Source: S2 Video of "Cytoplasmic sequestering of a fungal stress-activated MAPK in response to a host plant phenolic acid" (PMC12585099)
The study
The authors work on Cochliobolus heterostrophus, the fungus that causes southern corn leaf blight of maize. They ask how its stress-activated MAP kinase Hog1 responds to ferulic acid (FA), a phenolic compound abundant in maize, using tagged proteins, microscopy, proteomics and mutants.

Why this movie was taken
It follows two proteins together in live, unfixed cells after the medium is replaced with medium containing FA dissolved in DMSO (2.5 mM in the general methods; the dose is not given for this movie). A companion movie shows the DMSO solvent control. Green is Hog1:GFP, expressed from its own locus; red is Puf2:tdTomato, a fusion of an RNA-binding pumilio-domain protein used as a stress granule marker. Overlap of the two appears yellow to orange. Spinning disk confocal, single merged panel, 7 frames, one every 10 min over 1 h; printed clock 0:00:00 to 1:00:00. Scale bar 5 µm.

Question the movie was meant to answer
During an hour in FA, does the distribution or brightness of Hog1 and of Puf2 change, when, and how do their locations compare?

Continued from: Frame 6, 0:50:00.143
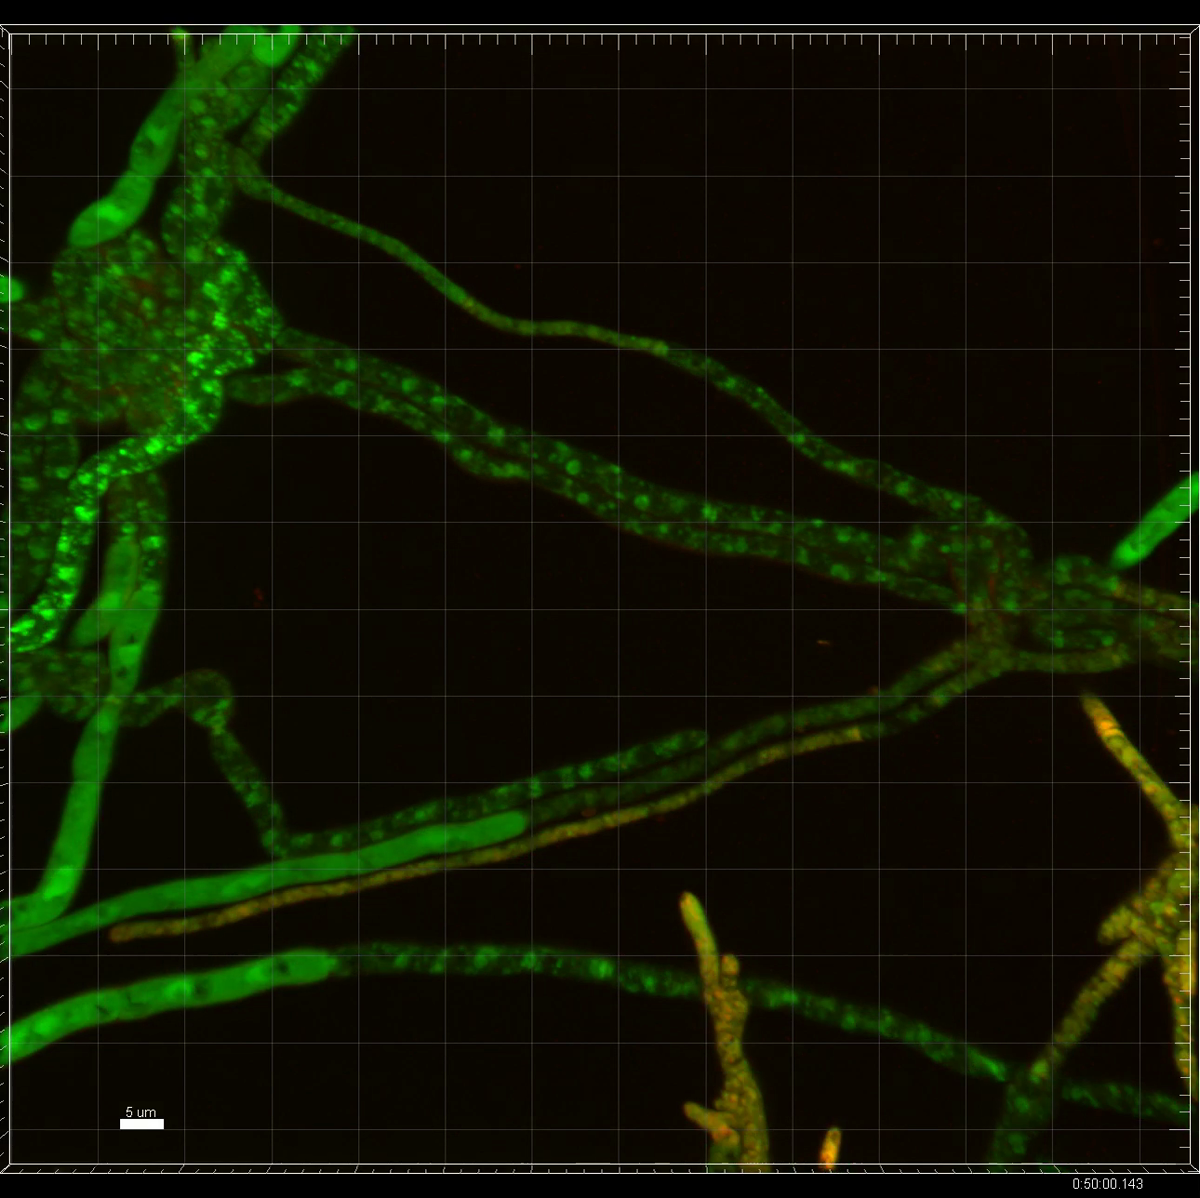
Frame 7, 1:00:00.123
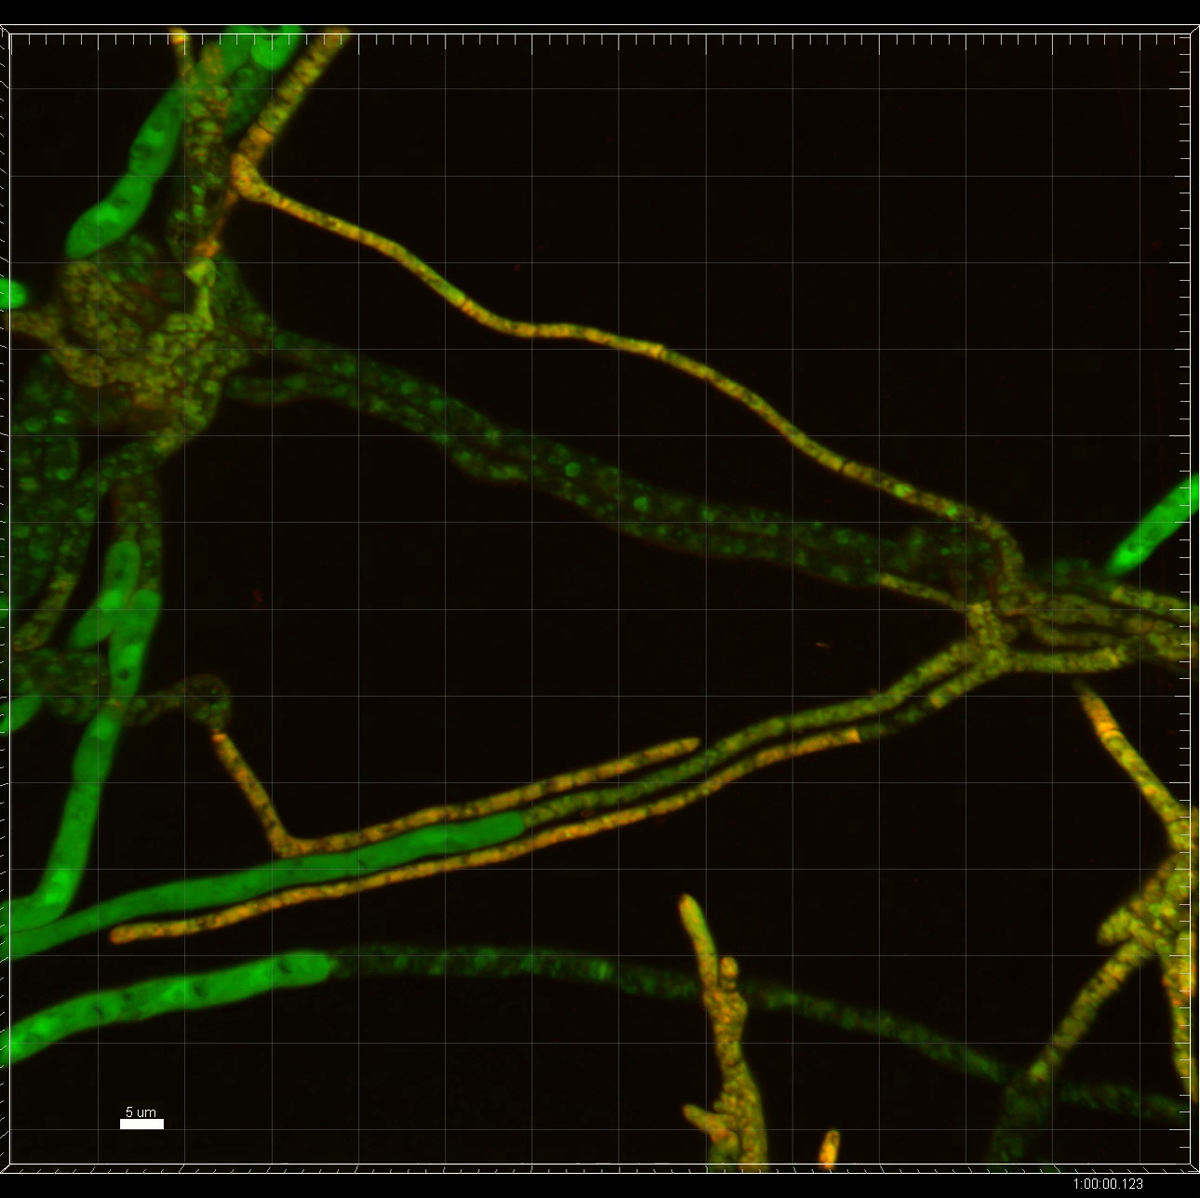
Collapse has become the main fate, ending Hog1 condensation in the hyphae where it was strongest. The bright hypha crossing the upper knot, already failing above the knot at fifty minutes, has now lost about half its remaining Hog1 signal and its sharp foci below it too. Mottled material is left, and part of the knot has shrunk. The upper short hypha of the bundle, still patterned at fifty minutes, has narrowed to about 1.5 µm.

The thin hypha shows the order: narrowing and Hog1 loss came with only a modest Puf2-channel rise, and the strong rise followed. Its Hog1-channel signal also rebounds, in nearly the same pattern, as it does in the collapsed bundle hyphae. A joint rise after collapse favours broad autofluorescence, although shrinkage could concentrate residual proteins. This overlap is therefore poor evidence that Hog1 joins Puf2 in stress granules.

The bright, focus-free compartments remain full-width with no Puf2-channel gain, so that gain follows collapse rather than exposure time alone. The paired hyphae are dimmer but mostly keep their presumed nuclei and some foci; where one end of the pair has narrowed, it has gained the signal. In the solvent control movie, hyphae keep their width and Hog1 level for the hour without new widespread foci. The foci and collapse therefore probably depend on ferulic acid, though only one field of each is available.

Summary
Hog1 is a stress-activated kinase that acts in nuclei and cytoplasm. Puf2, an RNA-binding protein, should report mRNA gathering into stress granules. At 0 min Hog1 filled the cytoplasm of these *C. heterostrophus* hyphae and was enriched in presumed nuclei, while Puf2 was barely above background. No consistent wave of nuclear import followed; in this fungus ferulic acid is known to cause rapid Hog1 dephosphorylation [PMC7910936]. By 20 min Hog1 formed submicrometre foci, most clearly in strongly expressing hyphae, and by 30–40 min these were denser and sharper, including in dimmer hyphae.

Some compartments took another course, beginning by 10–20 min. Their cytoplasmic Hog1 brightened by over a third in an hour up to sharp boundaries, probably closed septa. They formed no foci, kept their presumed nuclei at reduced contrast, and stayed wide to 60 min. Many others collapsed: a short tip by 30 min, the right-hand and branched hyphae by 40 min, and most of the thin and bundled hyphae by 60 min. They narrowed and lost Hog1 foci and nuclear enrichment, probably through lost turgor and membrane integrity. Signal in the Puf2 channel then rose strongly. A few hyphae, including much of the pair, stayed patterned but dimmer.

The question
The movie answers this partly. Hog1 redistributes clearly: foci appear at 20 min and spread by 30–50 min, while signal falls in most focus-forming hyphae and rises in the focus-free compartments. Puf2-channel signal is near background in intact hyphae, then rises from 30–40 min and is widespread at 60 min, strongly only in shrunken hyphae. Overlap is therefore extensive late, but mostly diffuse or patchy. Early Hog1 foci have no visible Puf2 partner, although the merge could hide weak Puf2. Whether late overlap is shared stress granules, concentrated protein or autofluorescence stays unresolved. The DMSO movie shows none of the main changes: Hog1 level holds, no widespread foci appear and no hyphae collapse. That points to ferulic acid, with one field per condition. In yeast, ferulic acid makes other stress granule markers punctate [PMC12505964], so granules remain possible. Separate channels and untagged hyphae are needed.

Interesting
1. Neighbouring compartments of one hypha meet different fates. In the long lower hypha the boundary seen by 20 min still holds at 60 min. Septal plugging may isolate them; I am fairly confident of the boundary, less of its cause. Test with a septum stain, a Woronin body marker and a plugging mutant.

2. The bright compartments keep volume, presumed nuclei and vacuole-like gaps, and never form foci. They may be sealed off and less stressed, with Hog1 accumulating or partly leaving nuclei, or they may be dying by another route. I am confident of the pattern, unsure of viability. Test with a nuclear-import reporter, a nuclear envelope marker and propidium iodide.

3. Hog1 foci form as hyphae dim, while focus-free compartments do not dim. Ferulic acid is a weak acid, cytosolic acidification quenches many GFPs, and in yeast low intracellular pH on energy depletion drives condensation of Sup35 [PMC10526957]. Acidification could therefore explain part of both changes, leaving less true protein loss. This is speculative. Test with ratiometric pHluorin, buffered medium, a pH-resistant Hog1 tag and Hog1 immunoblots.

